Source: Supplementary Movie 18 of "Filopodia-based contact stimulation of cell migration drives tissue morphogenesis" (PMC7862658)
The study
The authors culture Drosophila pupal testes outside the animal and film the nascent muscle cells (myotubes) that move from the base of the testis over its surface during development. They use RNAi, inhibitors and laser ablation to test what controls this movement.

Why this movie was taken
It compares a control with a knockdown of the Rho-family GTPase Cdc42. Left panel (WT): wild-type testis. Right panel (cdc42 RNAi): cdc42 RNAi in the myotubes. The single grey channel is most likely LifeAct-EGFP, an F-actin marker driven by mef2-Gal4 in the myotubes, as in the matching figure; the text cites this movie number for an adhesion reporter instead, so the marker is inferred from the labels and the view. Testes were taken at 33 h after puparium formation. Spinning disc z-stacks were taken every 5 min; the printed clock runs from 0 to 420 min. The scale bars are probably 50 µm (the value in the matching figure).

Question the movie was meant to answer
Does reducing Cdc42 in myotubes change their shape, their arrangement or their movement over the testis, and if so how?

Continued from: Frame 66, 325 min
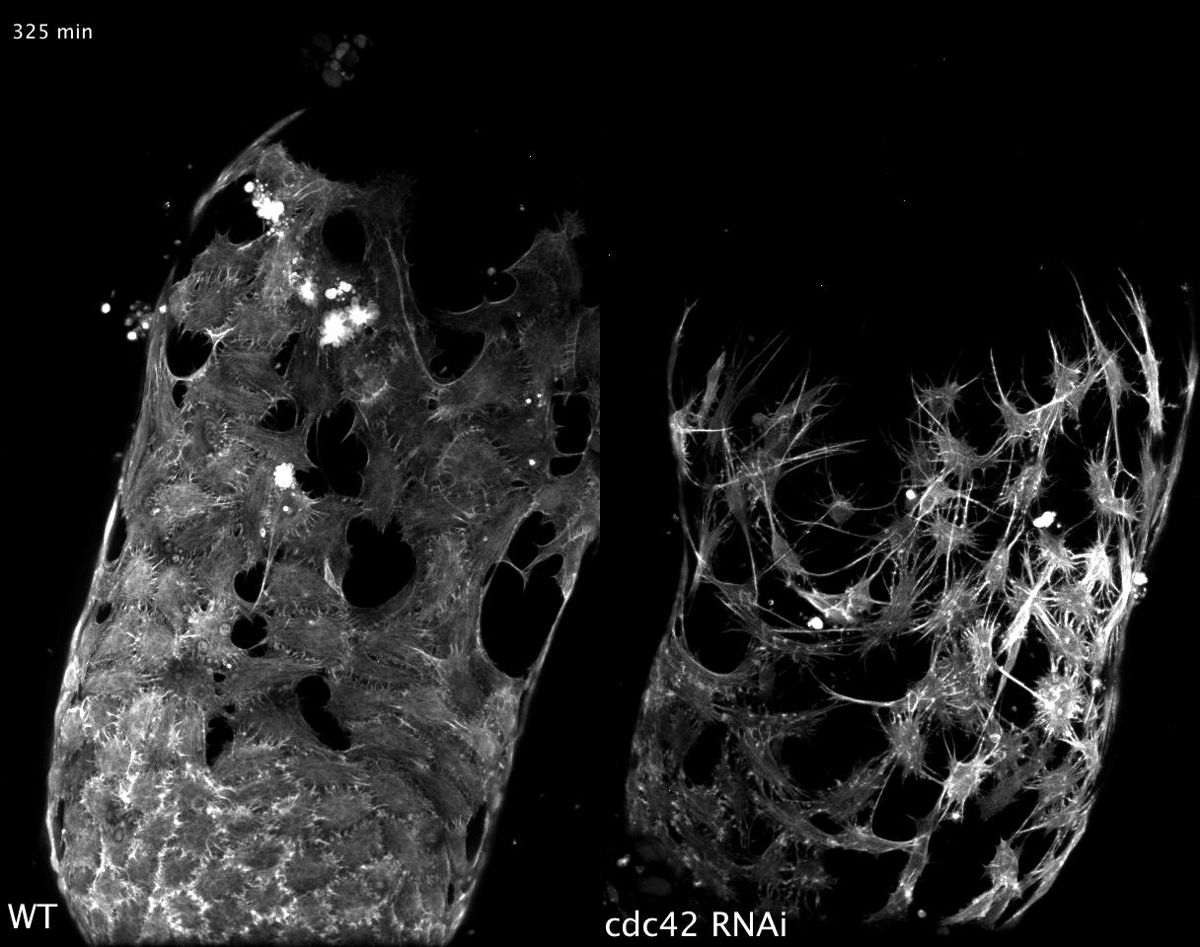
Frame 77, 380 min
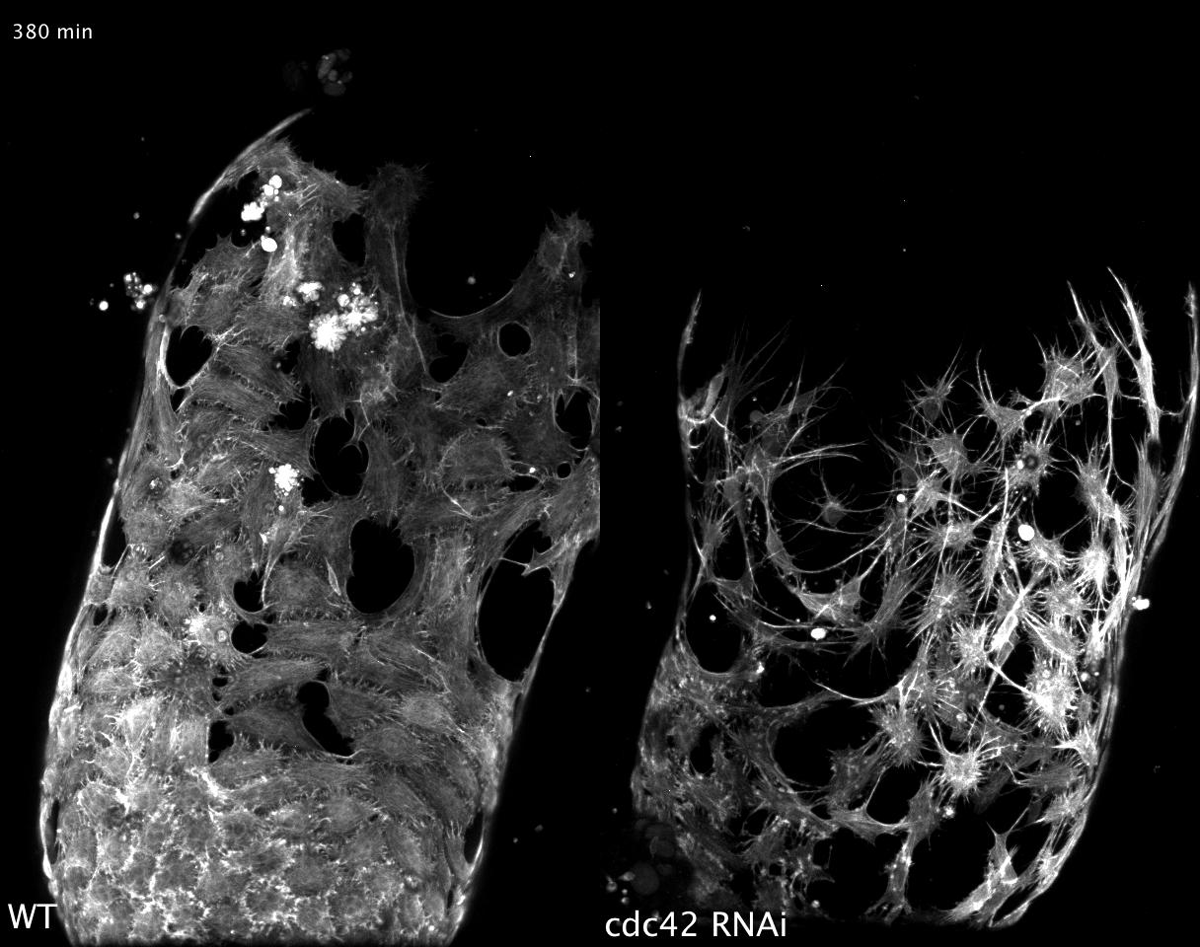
The wild-type myotubes use cohesion to fill in behind their leading cells. Over the deep side bay at the front, flanking cells spread and join until its floor moves tipward, leaving two small enclosed openings behind a smooth concave edge. A dim, spiky cell at the middle of the front also advances a little, while the leading cell on the opposite flank hardly moves. Mid-sheet, the large gap loses its scalloped outline and becomes a smooth oval without clearly closing, so rim tension probably reshapes it faster than protrusion fills it. The rounded fragments remain, but neighbours keep the sheet connected around them.

The cdc42 RNAi myotubes barely change their front or arched chains. LifeAct signal is rising in both testes, so brightness alone says little about contraction. On the crowded flank, though, the neighbour at the far end of the star-shaped cell's tether brightens by about a third, against about a tenth for the flank as a whole, while the star-shaped cell itself gains little more than the flank. The tether persists with little shortening, so any pull is mostly resisted by other attachments. Basal gaps stay open behind curved cell edges. Abundant spikes and stable links without spreading fit impaired contact turnover, though low cell density remains an alternative.

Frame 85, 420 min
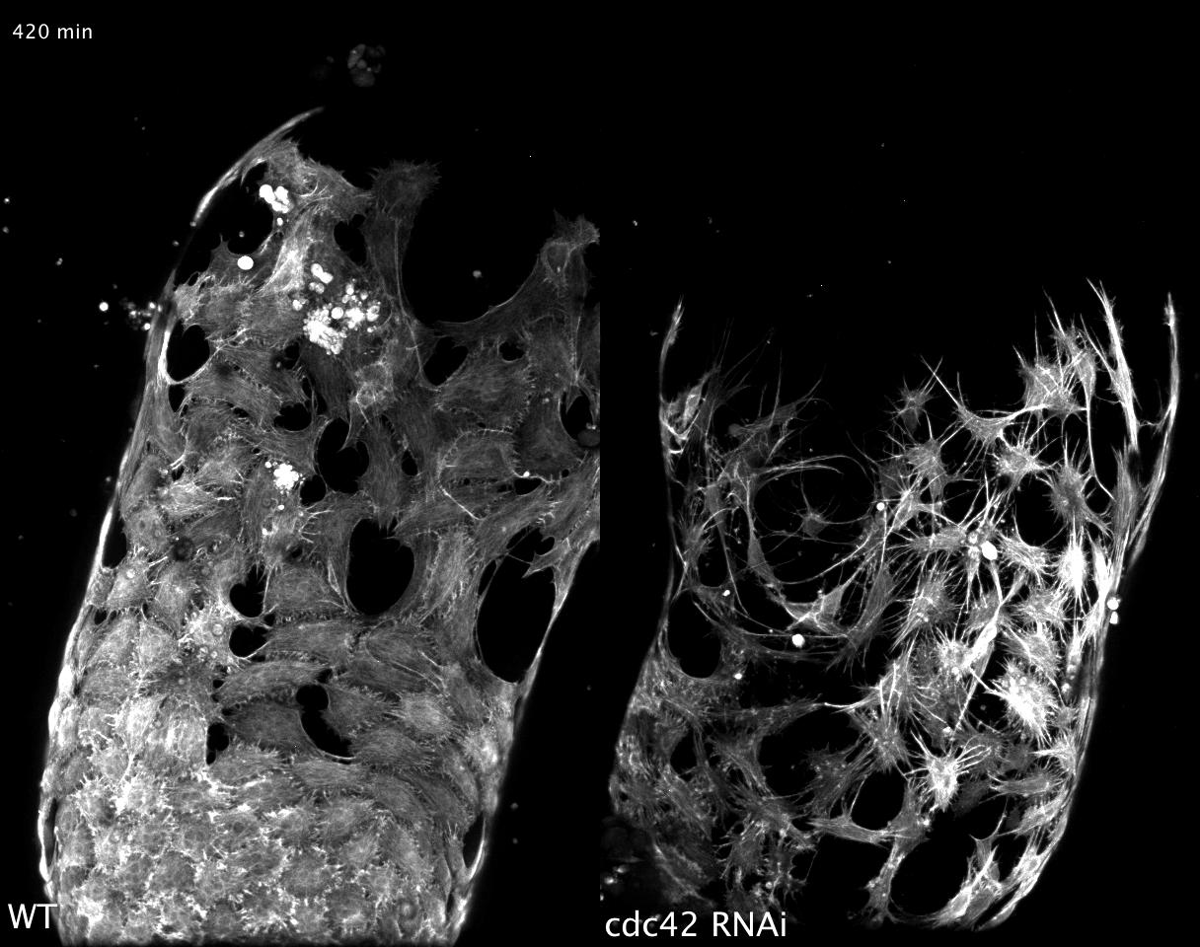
The wild-type myotubes spend the last 40 min consolidating their sheet rather than advancing it. Beside the front, cells spread over one of the two newly enclosed openings, shrinking it from a circle to a slit, and the nearby bay edge fills in slightly. The leading cells stand almost still. Mid-sheet, a spiky edge pushes a notch into the smooth oval, so protrusion still works against rim tension. The dead-cell fragments scatter without tearing the surrounding sheet, which now covers about 90% of the mid-testis.

The cdc42 RNAi myotubes keep their ragged front, arched chains and large gaps once a sideways drift of the testis is discounted. On the crowded flank, the star-shaped cell and its tethered neighbour stay bright and spiky, but neither spreads.

Over 420 min, the movie supports a Cdc42 role in cell spreading and in the contact replacement that keeps the sheet closed, more than in making spikes. The effect on speed is uneven: the wild-type front gained about 50–90 µm, and the knockdown lone leader only about 12 µm, yet cells and processes on one knockdown flank gained about 80 µm, and both testes stalled after about 300 min. Low cell number remains possible.

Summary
Nascent myotubes cover the fly testis by protruding, holding on to neighbours and replacing lost contacts. From 0 min the wild-type myotubes form a nearly continuous sheet of flattened cells with interdigitating F-actin spikes. They remodel it continually: a taut strand across a gap shifts its anchors but survives until cells close along it at about 155 min, basal gaps narrow to 420 min, and openings near the front widen or merge behind smooth rims. A flank cell rounds up by 80–85 min, front cells brighten from about 130 min and become spheres by 220 min, and two more round up at 290–300 min, probably through cell death, yet neighbours keep the sheet connected. Cover of the mid-testis rises from about 77% to 90%. The front gains about 50–90 µm, mostly before 300 min.

The cdc42 RNAi myotubes start sparse and star- or spindle-shaped. They lose a central strand by about 45 min, gather into chains by 110 min, and cover only about half of the central testis until 275 min and about 60% at 420 min, while spiking and probably pulling on one another. One flank moves tipward as aligned strands.

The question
The movie answers partly. On shape and arrangement it is fairly clear: Cdc42-depleted myotubes are less spread, star-shaped or stretched, and form an open net with arched chains where wild type forms a sheet. The 0, 110, 220 and 420 min frames show this. Spikes persist, so residual Cdc42 or other regulators can support them. On movement the result is uneven: the knockdown front starts and ends farther back and the lone leader gains only about 12 µm, but cells and processes on one flank gain about 80 µm, close to wild type. Movement is therefore not abolished, and the front becomes ragged. Drift has no independent landmark here, but the wild-type testis outline does not shift tipward after the first hour. Poor contact turnover is an inference, and low cell number remains possible. One testis per condition is shown.

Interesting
First, many mid-sheet wild-type myotubes become elongated across the testis, with parallel F-actin fibres, by 325–420 min, while basal cells stay compact and spiky. A second LifeAct control from the same study shows the same by about 205–310 min, and encircling, stretching myotubes are known from later pupal testes (PMC5769643). This is probably early muscle alignment, though passive stretching is possible. I am fairly sure of the shape change, less of the cause. Measuring cell orientation in fixed testes of increasing age, and cutting the sheet by laser, would separate these.

Second, cdc42 RNAi myotubes at the flank front carry long, straight processes by about 220 min that look longer than wild-type spikes. They could be filopodia, or retraction fibres that fail to withdraw where they trail; confidence is moderate, since bare surface makes them easier to see. Tracking their lifetimes, and imaging an adhesion reporter, would test it.

Third, rounded bright cells appear in both genotypes, and the wild-type sheet stays connected around them. Death from culture stress, or developmental culling, could explain this; death is likely, its cause unknown. A live caspase reporter, compared with freshly fixed testes, would tell.

